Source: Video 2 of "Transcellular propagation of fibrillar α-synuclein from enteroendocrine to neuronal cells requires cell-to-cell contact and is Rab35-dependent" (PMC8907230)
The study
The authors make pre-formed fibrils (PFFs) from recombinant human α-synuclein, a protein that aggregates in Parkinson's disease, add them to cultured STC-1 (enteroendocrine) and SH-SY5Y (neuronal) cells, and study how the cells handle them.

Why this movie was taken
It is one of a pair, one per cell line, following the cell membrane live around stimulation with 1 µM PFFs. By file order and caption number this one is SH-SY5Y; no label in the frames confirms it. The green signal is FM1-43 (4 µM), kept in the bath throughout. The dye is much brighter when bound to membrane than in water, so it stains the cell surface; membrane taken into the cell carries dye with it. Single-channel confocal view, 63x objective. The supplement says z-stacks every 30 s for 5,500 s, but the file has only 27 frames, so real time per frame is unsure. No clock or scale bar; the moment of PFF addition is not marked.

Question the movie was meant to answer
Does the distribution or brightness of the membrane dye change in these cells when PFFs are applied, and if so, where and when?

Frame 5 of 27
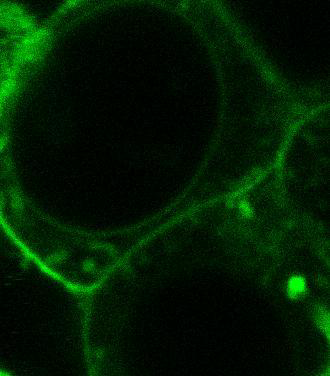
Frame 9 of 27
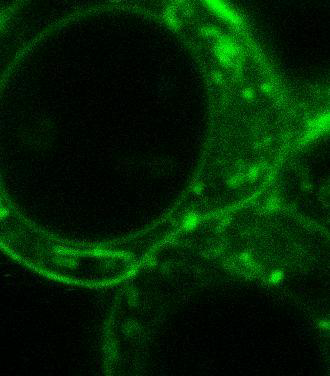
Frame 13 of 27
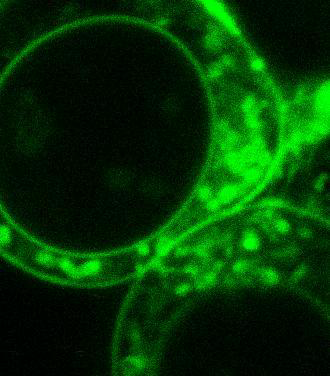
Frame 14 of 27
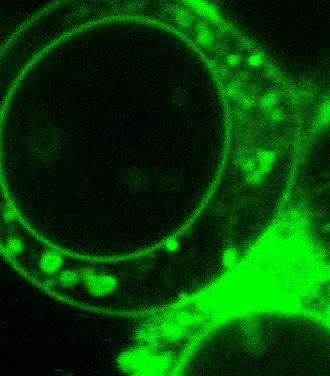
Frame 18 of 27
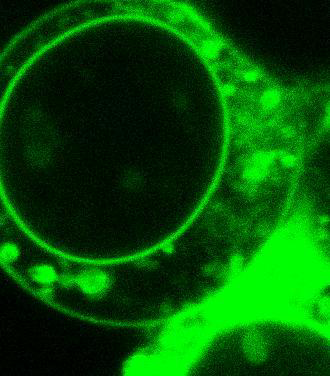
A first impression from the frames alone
The nuclear envelope becomes one of the brightest membranes while the cell still looks closed. Seen: a thin nuclear ring appears around frames 5-7, strengthens steadily, and outshines the outer plasma membrane by about frames 14-18. Meanwhile the cytoplasm beneath the nucleus stays dark and the nucleus does not fill. Known: FM1-43 crosses bilayers poorly and ordinary endocytosis does not deliver surface membrane to the nuclear envelope, but FM dyes can pass some cation channels. Inference: a slow leak into the ER and envelope starts long before bulk failure. Channels, tiny defects, or lipid exchange at ER-plasma membrane contacts are possible routes. Contact-mediated dye transfer would be unusual and is speculative.

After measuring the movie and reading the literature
Membrane dye gradually lights up the nuclear rim
In one neuronal-line cell under α-synuclein fibrils, a dye meant for the cell surface gradually stained the rim of the nucleus until it outshone the surface; dye leaking into an injured cell is the likeliest route, but this was not tested.

What cannot be tested comes first: there is no cell without PFFs, no impermeant DNA dye, no endocytosis or channel block, and the moment of PFF addition cannot be found. The route of the dye and the cause are inferred.

What is seen is solid. FM1-43 should mark the surface and membrane taken from it. In the upper SH-SY5Y cell the nuclear rim climbs from 33 (frame 1) to 74 (frame 10), 133 (frame 14) and 211 (frame 20), while the outer membrane falls from 246 to about 95 and then stays at 92-129; they cross at frames 12-13. A second sector agrees, and the rise continues through two view jumps. The rim is faintly present before frame 5, so no onset can be dated, and early surface dimming contributes strongly to the ratio.

The rim brightens in 4 of 4 cells measured, including 3 STC-1 cells. It outshines the surface in only 1 of 3 cells where both were measured: not in STC-1 cells B or C. The title observation therefore belongs to one cell.

The most informative detail is inside the nucleus. In the SH-SY5Y cell a nucleolus-like body and the nucleoplasm brighten during the rise. Vesicles would not place dye there; soluble dye could pass nuclear pores. The cell also rounds, a clear zone appears, and its neighbour saturates at frames 13-14; STC-1 cells label at different times and mostly end flooded. I infer leak into injured cells, about 65%.

Evidence against: in STC-1 the rim reaches 71-129 while the nuclear core is still 0-2, although black clipping may hide weak signal. With tracking, the nucleolar signal in the main cell does not follow the rim proportionally, and dips at frames 15-16. These leave room for channel entry, vesicular delivery or contact transfer. The ratio near 2 fits two bilayers against one, but the 8-bit scale is uncalibrated.

Fig. 3d of the paper shows the rim unmarked, and Fig. 3e pools intracellular signal as internalization; the passages returned mention neither envelope nor leak. That FM1-43 stains internal membranes of damaged cells is known (PMC12338662), and channel or cytosolic entry is known elsewhere. What remains is a new instance, and a caution that late FM1-43 brightness here is not safely read as endocytosis alone. A dye-only control with an impermeant DNA dye would decide between ordinary leak and anything more interesting.

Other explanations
Channel permeation in still-intact cells (about 16%): FM1-43 permeates mechanosensitive channels (PMC1779769) and enters hair-cell cytosol (PMC3914975). Fits a slow rise and a rim that precedes flooding; not separable from leak here. Against: rounding, neighbour saturation and later flooding suggest injury.
Endocytic delivery to ER/envelope (about 8%): vesicles and tubules are plentiful, and transcytosis to ER is claimed in outer hair cells (PMC6538584). Against: the rim is smooth, and it does not explain a nucleolus-like signal.
Lipid transfer at ER-surface contacts (about 7%): the rim before nucleoplasm in STC-1 is compatible. Against: does not predict nucleolar signal; no specific evidence for it.
Display, focus or plane effects alone (about 4%): explain the early surface dimming and parts of the steps at f13-14 and f23-24. Against: rim rises in two sectors, across both jumps, and in three STC-1 cells.
Separate question of cause: phototoxicity, saline or long dye exposure could cause the same leak without PFFs; not testable, so no PFF causation is claimed.

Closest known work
Nearest: PMC12338662 (opened, passages): histone-injured endothelial cells; FM1-43 'floods the cytoplasm and stains internal membrane structures of damaged cells'. Same dye and logic; different stimulus, nucleus reported unstained, no rim time course in passages read. Left as new: the rim-versus-surface time course under PFFs in two cell lines.
PMC1779769 (opened, passages): FM1-43 permeates mechanosensitive channels in DRG neurons; dye does not enter the nucleus.
PMC3914975 (opened, passages): FM dye enters inner-hair-cell cytosol even on ice, masking endocytosis.
PMC6538584 (opened, passages): FM dye said to reach ER by vesicles in outer hair cells; same destination, other route.
PMC4302650 (opened, passages): FM1-43 entry and LDH release as injury markers.
PMC8187924 (opened, passages): fluorescent sterol labels plant nuclear envelope non-endocytically; different probe.
PMC10601989 (opened, passages): FM1-43 fills hair-cell cytoplasm, nucleus unlabelled.
PMC3001441 (search opening only): α-synuclein oligomers and membrane permeabilisation.

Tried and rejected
A check returned nothing. Ellipse fits left the rim in several frames; not used for intensities. First column script took nuclear noise for the rim at f11 and from f13 on; replaced by a check. STC-1 ray script failed on near-zero cores. In a check, STC-1 values outside the listed frame ranges pick up the surface membrane, vesicles or noise, and B is the least clean. Frame 3 outer membrane (65) and f1-5 nucleolus values (edge signal) are failures; fixed-search nucleolus often lies on its box border. My earlier claim that the nucleolus tracks the rim proportionally is withdrawn: better tracking did not hold it. Frame-to-minute conversion abandoned: 30 s interval, 27 frames and Fig. 3d/e times do not reconcile.

